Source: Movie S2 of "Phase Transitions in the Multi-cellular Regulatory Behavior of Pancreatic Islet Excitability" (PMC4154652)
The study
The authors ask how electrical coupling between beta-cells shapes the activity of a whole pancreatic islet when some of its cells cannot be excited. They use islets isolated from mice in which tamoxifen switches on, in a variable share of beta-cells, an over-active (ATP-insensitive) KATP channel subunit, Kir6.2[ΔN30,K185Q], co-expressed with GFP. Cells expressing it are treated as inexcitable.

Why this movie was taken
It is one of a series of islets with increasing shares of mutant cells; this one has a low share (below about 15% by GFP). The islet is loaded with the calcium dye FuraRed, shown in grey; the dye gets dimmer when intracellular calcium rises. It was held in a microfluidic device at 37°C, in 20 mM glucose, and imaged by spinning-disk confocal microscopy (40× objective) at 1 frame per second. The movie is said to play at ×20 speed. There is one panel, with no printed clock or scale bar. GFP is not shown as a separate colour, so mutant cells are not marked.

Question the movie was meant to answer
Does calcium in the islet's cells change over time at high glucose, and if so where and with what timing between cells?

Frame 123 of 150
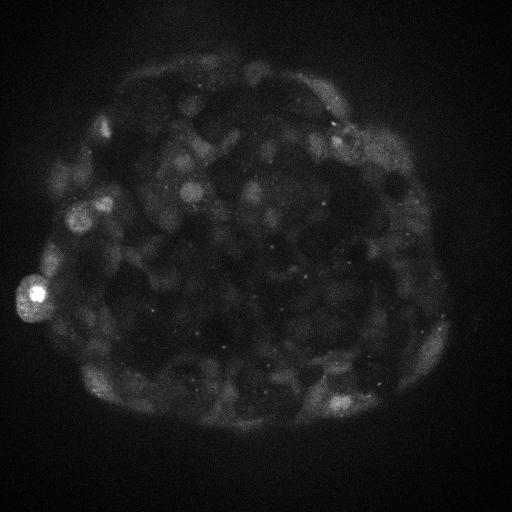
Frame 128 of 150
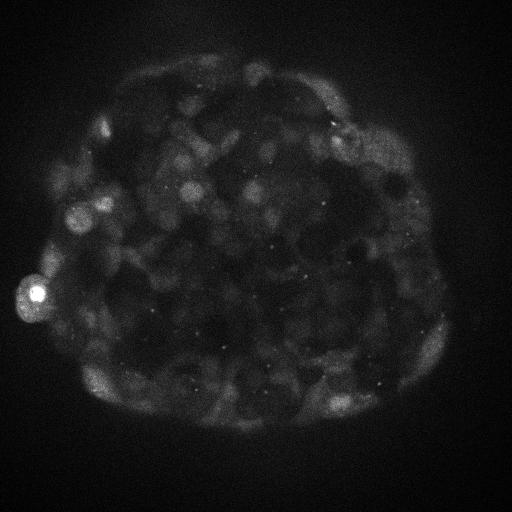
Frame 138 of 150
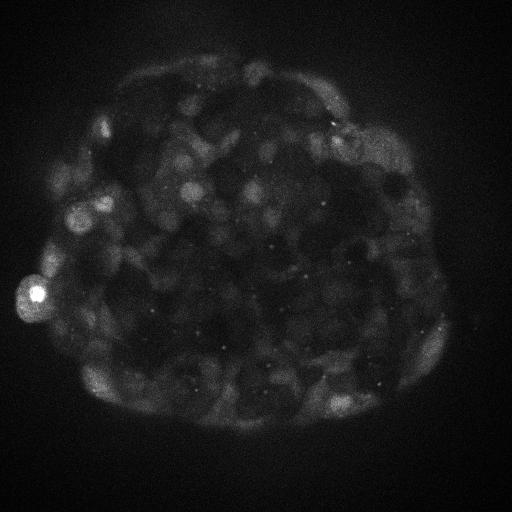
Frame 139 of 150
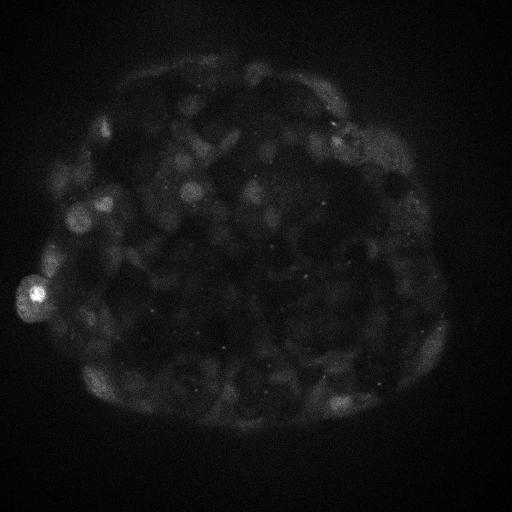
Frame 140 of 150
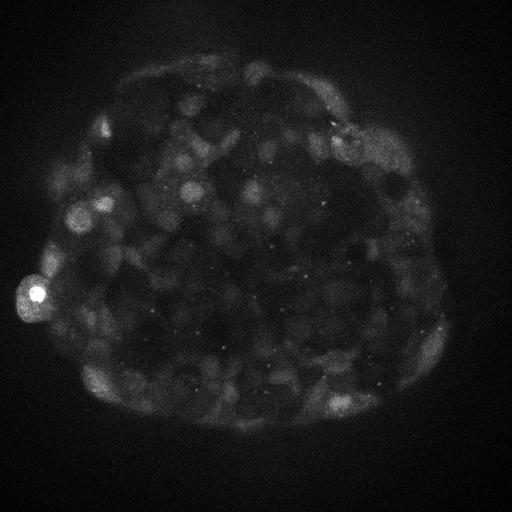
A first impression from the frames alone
The order of activation reverses: the skipped region fires first and the usual leader follows. The cells left out of the partial event drop together near 122 s, while the leading margin and the small bright cell fade a few seconds later and the elongated cells later still. The far region can therefore start a burst itself and is not a passive follower. Its 39 s wait may approximate its own slower rhythm when it is not driven, which is a guess from one interval. Wave origins are reported to move in other islets (PMC11820133); here the switch directly follows a failed wave, suggesting it depends on recent firing history.

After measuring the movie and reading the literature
Burst order flips once after incomplete islet burst
In one mouse islet with a few electrically silenced cells, one side led four calcium bursts in a row, then fired largely alone, and at the next burst the skipped side fired about two frames before the usual leader.

The reversal is real, but it is one event. In this islet, calcium bursts (FuraRed dimming) start on the right and lower right in 4 of 4 early bursts, and the left, top and inner cells follow 2.5-3.3 frames later. In the next burst shared by both sides the left leads by 1.7 frames (95% interval 1.1-2.4). Cross-correlation gives the same change of sign. Between them, near frame 105, the right fell 7.6% while the left only sagged slowly by 2.2%.

At the reversed burst 7 of 7 left, top and inner regions fell at 120.6-122.5. Three of five right regions were resolved and later: centre 123.0, mid margin 123.9, lower-right elongated cells 124.9. The upper margin loses its signal when haze is subtracted, and the other elongated cell is too noisy to place, so the claim that all leading and elongated cells follow is too wide. Drift, the single dark frame, haze and noise do not explain the order. The wild-type movie shows 0 reversals in 12 bursts.

The cause is untested. Nothing here repeats the partial burst, images in depth or marks mutant cells, and no model was run. The best reading is two weakly locked regions: the left was not recruited near 105 and, still unspent, reached threshold just before the right's next beat. The lower-right elongated cells kept beating every 19-27 frames while the left waited about 38. Several results speak against it or limit it. The left fell as fast as a recruited region, so a hidden source may have driven both sides. The regions have no clear difference in period. The few left blocks that pass threshold in the partial event and at the end of the movie are also early (36 and 18 of 138), so the order may have begun to change during the failed burst rather than after it. The '39 s own rhythm' is not supported, and frame time itself is uncertain.

The passages read in the source paper call such islets almost fully synchronous, yet Fig. 2B panel II seems to plot a change of order between bursts; this match is by eye.

The kind of event is known. PMC6624746 states that islet waves do not always share a source or cross the whole tissue; PMC11820133 shows leaders changing between oscillations. What remains is one sequence: a failed burst, then a switch of leader. Whether the first causes the second needs many partial bursts in long, three-dimensional recordings.

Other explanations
(1) Hidden source outside the plane reaching the left first: about 25%. For: both sides fall fast at this event. Untestable in one plane. (2) Chance change of wave origin unrelated to the failed burst: about 25%. For: origin shifts between oscillations in PMC11820133; few left blocks early also in events 5 and 7. Against: four same-order bursts first; 12 of 12 stable in S1. (3) Artefact of haze, drift or noise: below 5%. Noise passes the threshold in 0-3% of trials; the order of the resolved regions survives haze subtraction. Within the best explanation, whether the right was advanced by the left or fired on its own clock is undecided.

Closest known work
Nearest: PMC6624746 (passages opened): waves spread 'not always from the same source and not always throughout the whole syncytium'. Same two elements; what is left as new is only their sequence, one time, in a low-mutant islet. PMC11820133 (passages opened): leader cells and wave axis change between consecutive oscillations, over half of islets, explained by competing glucokinase gradients; slow oscillations, 3D. PMC5743929 (passages opened): model and slices, dynamic excitable regions launch waves whose reach depends on the state of neighbours. PMC3554663 (passages opened): repeated waves in roughly one direction, as in S1. PMC3585390 (passages opened): correlation falls with distance.

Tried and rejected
Haze (subtracted: resolved order stays, upper right margin lost). Drift (registered). Dark frame 139 (interpolated). Noise (0-3% false passes). Different regional periods (not found). Return to right-first order at event 7: not shown; 18 of 138 left blocks pass and lean the other way, and the movie ends. Repeats in S3, S4: not testable. First cross-correlation failed on window bounds, redone in a check.

